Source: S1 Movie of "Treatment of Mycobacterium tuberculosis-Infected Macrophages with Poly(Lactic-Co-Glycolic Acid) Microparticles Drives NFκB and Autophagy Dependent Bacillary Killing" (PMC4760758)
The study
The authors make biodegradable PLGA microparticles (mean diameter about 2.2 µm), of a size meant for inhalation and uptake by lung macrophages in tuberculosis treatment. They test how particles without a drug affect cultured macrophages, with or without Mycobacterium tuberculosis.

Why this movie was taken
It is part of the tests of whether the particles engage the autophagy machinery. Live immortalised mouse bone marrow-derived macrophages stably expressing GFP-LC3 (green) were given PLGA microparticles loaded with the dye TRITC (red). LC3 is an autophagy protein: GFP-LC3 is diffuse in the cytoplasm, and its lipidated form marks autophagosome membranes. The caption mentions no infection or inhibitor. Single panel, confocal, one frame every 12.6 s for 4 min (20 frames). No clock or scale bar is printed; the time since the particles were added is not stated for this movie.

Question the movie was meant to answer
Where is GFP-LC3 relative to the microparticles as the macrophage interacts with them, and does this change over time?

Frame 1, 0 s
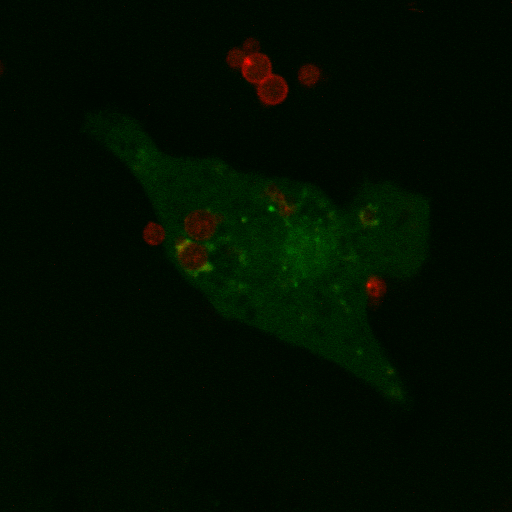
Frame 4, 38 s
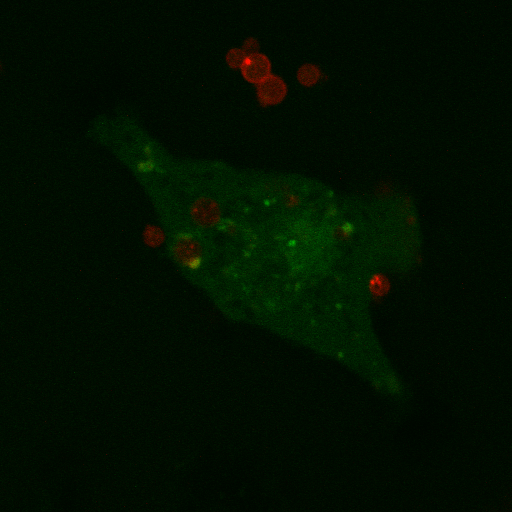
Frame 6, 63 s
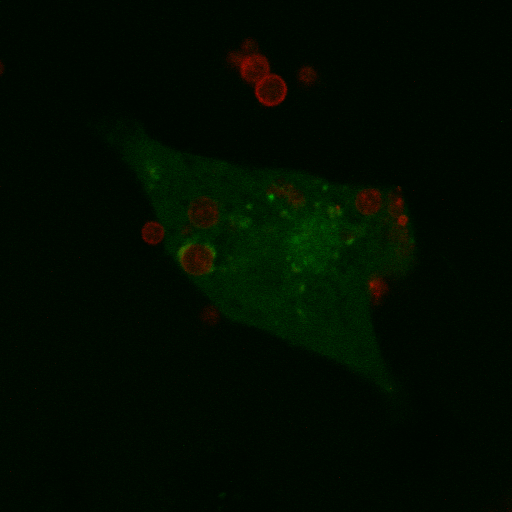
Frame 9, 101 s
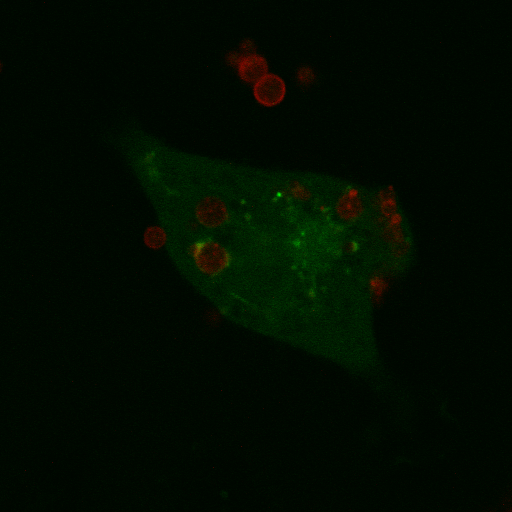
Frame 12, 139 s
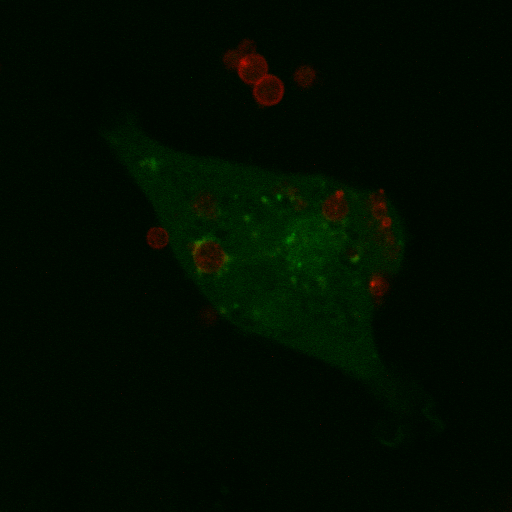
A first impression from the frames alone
LC3 patches coincide with TRITC material lying outside the sphere. Seen: LC3 patches also carry TRITC from the start, a TRITC bulge sits beside the margin-facing patch from 88 s, and a compact bright TRITC spot lies between or under the patches from 176 s. The almost bare neighbour lacks comparable bulges. Some equally bright LC3 puncta carry no TRITC, which argues against simple spill-over. Inference: LC3 may mark sites where dye, polymer or membrane leaves the phagosome, so shedding of cargo rather than the sphere itself may correlate with LC3.

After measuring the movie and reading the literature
Particle dye and autophagy marker share small bodies
In one mouse macrophage that had eaten dye-loaded plastic particles, the autophagy protein LC3 sat on patches that also held red signal outside the round particle (20 of 20 frames) and on most of the lasting small red bodies elsewhere in the cell (28 of 36 tracks), but the movie does not show the dye being shed from the particle.

A macrophage takes a particle into a phagosome, and LC3 can be attached to that membrane. Here one large ingested sphere carries LC3 in patches while a similar sphere beside it is almost bare. The first reader saw particle dye in the patches, outside the sphere, and proposed shedding.

What is missing comes first. One cell, one movie, one plane every 12.6 s: there is no unlabelled or single-label control, no polymer-bound dye and no lysosome marker. The nature, origin and direction of the red material cannot be tested.

The overlap itself is seen. Beyond the sphere's rim, red is higher where LC3 is rich in 20 of 20 frames (frame 1: 25.7 vs 1.5; frame 19: 15.2 vs 2.1). A tighter ring gave weaker contrast in late frames. The bare neighbour has far less red outside it (1.6-4.7), although even there red follows LC3 weakly in 7 of 11 frames. Colour leak is small: cytoplasm and three of four bright lasting LC3 tracks have red near 1 or below, against 40-80 in patches.

Two details need correcting. The margin-side lobe is present in frame 1 and only changes size or plane at 88 s. The compact spot from 176 s has no LC3 above cytoplasm and appears during a focus change.

The more telling result is elsewhere in the cell. Of 36 small red tracks lasting three or more frames, 28 are LC3-positive, against 0.8 expected after a 10 px shift; 60 of 105 shorter ones are, against 6.2. Changing thresholds or shifting time gives the same answer. Eight lasting and 45 short tracks lack LC3, and only 27 of 65 lasting LC3 tracks clearly hold red. So in this cell LC3 marks most, not all, of the small red bodies, and many LC3 bodies are not of this kind. I infer that the patches are such bodies docked on, or continuous with, the phagosome. They may be free dye, debris or tiny particles; faint ones could include autofluorescence. No departure from the sphere was seen, so shedding is possible but not shown.

The paper shows this same cell at 3 h and reports LC3 around particles; in the passages read it does not mention dye outside them. Its finding that most particles in lysosomes are LC3-negative at about 2 h counts against calling the red bodies lysosomes. Encapsulated dye leaking from PLGA, and patchy phagosomal LC3 with speculated pinching-off, are in print. What is left as new is the two together, in one cell. The next test is polymer-bound plus releasable dye, a lysosome marker and three-dimensional tracking in many cells.

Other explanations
(1) Shedding proper: dye, polymer or membrane leaves the coated phagosome at LC3 sites (first reader). For: red beyond the rim under LC3 in 20 of 20 frames, and much more than on the bare sphere. Against: 0 budding or departure events seen, though none were tracked systematically; lobes present from frame 1; compact spot without LC3; many LC3-positive red bodies lie far from this sphere. About 15%.
(2) Very small PLGA particles or fragments ingested alongside, each coated by LC3. For: small bright red bodies adhere to other particles, and one small red body at upper right wears an LC3 ring or cap. Against: many bodies are dim and irregular. About 17% as the sole cause; it overlaps with the best explanation.
(3) Autofluorescence of lysosomes or lipofuscin in both colours. For: no unlabelled control; most bodies are faint. Against: patch red is as bright as particles; red-poor LC3 tracks (17 of 65) and LC3-poor red tracks (8 of 36) both exist. About 10%.
(4) GFP bleed-through or blur. Against: leak about 1-2% or less at clean points, red well beyond the rim, overlap lost at a 10 px shift. About 3%.

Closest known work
Nearest: PMC11864675 (opened at passages): LC3 clusters at discrete puncta on the phagosome membrane, and the authors speculate that LC3-rich regions might be pinched off. Same: patchy LC3. Differs: membrane proteins, no cargo dye, speculation. Left as new: in one PLGA-fed cell, LC3 patches and most lasting small bodies carry particle-colour signal.
PMC4760758 (opened): same cell; LC3 around particles only.
PMC8769646 (opened at passages): LC3-family autophagosomes are recruited to and fuse with phagosomes in C. elegans. Same: LC3 bodies on a phagosome. Differs: delivery, apoptotic cargo; no cargo dye in the vesicles in the passages read.
PMC8399891 (opened at passages): encapsulated dye can leak from PLGA nanoparticles and mislead; covalent dye stays. Differs: other dyes and sizes, no LC3 in the passages read.
PMC13144738 (opened at passages): damaged endolysosomes and phagosomes form dynamic LC3-positive membranes. Differs: damage agents, no PLGA in the passages read.
PMC12377716 (opened at passages): fragmentation of ingested bacteria; no LC3 link in the passage read.
PMC11939036 and PMC9842589: abstracts only. Ten searches of titles and abstracts found no direct match, which is weak evidence of absence.

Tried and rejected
Disc fit on red failed for the coated sphere because patches pulled it off centre; the GFP hole was used, and then a true-radius ring because the hole is smaller than the red disc. Rim-versus-interior dye ratio to test surface-dye loss (ingested 0.88-0.98, outside 1.13 and 1.39): the fit on the top ring failed and focus confounds it, so not used. Margin-sector outer edge: contaminated by neighbouring spheres in frames 1-5. Rejected: onset at 88 s; LC3 at the 176 s spot; spill-over. Withdrawn from my first draft: 'the brightest LC3 puncta have no dye' as a general rule; it is 3 of 4 bright tracks, and the earlier puncta list had been pre-filtered for low red.

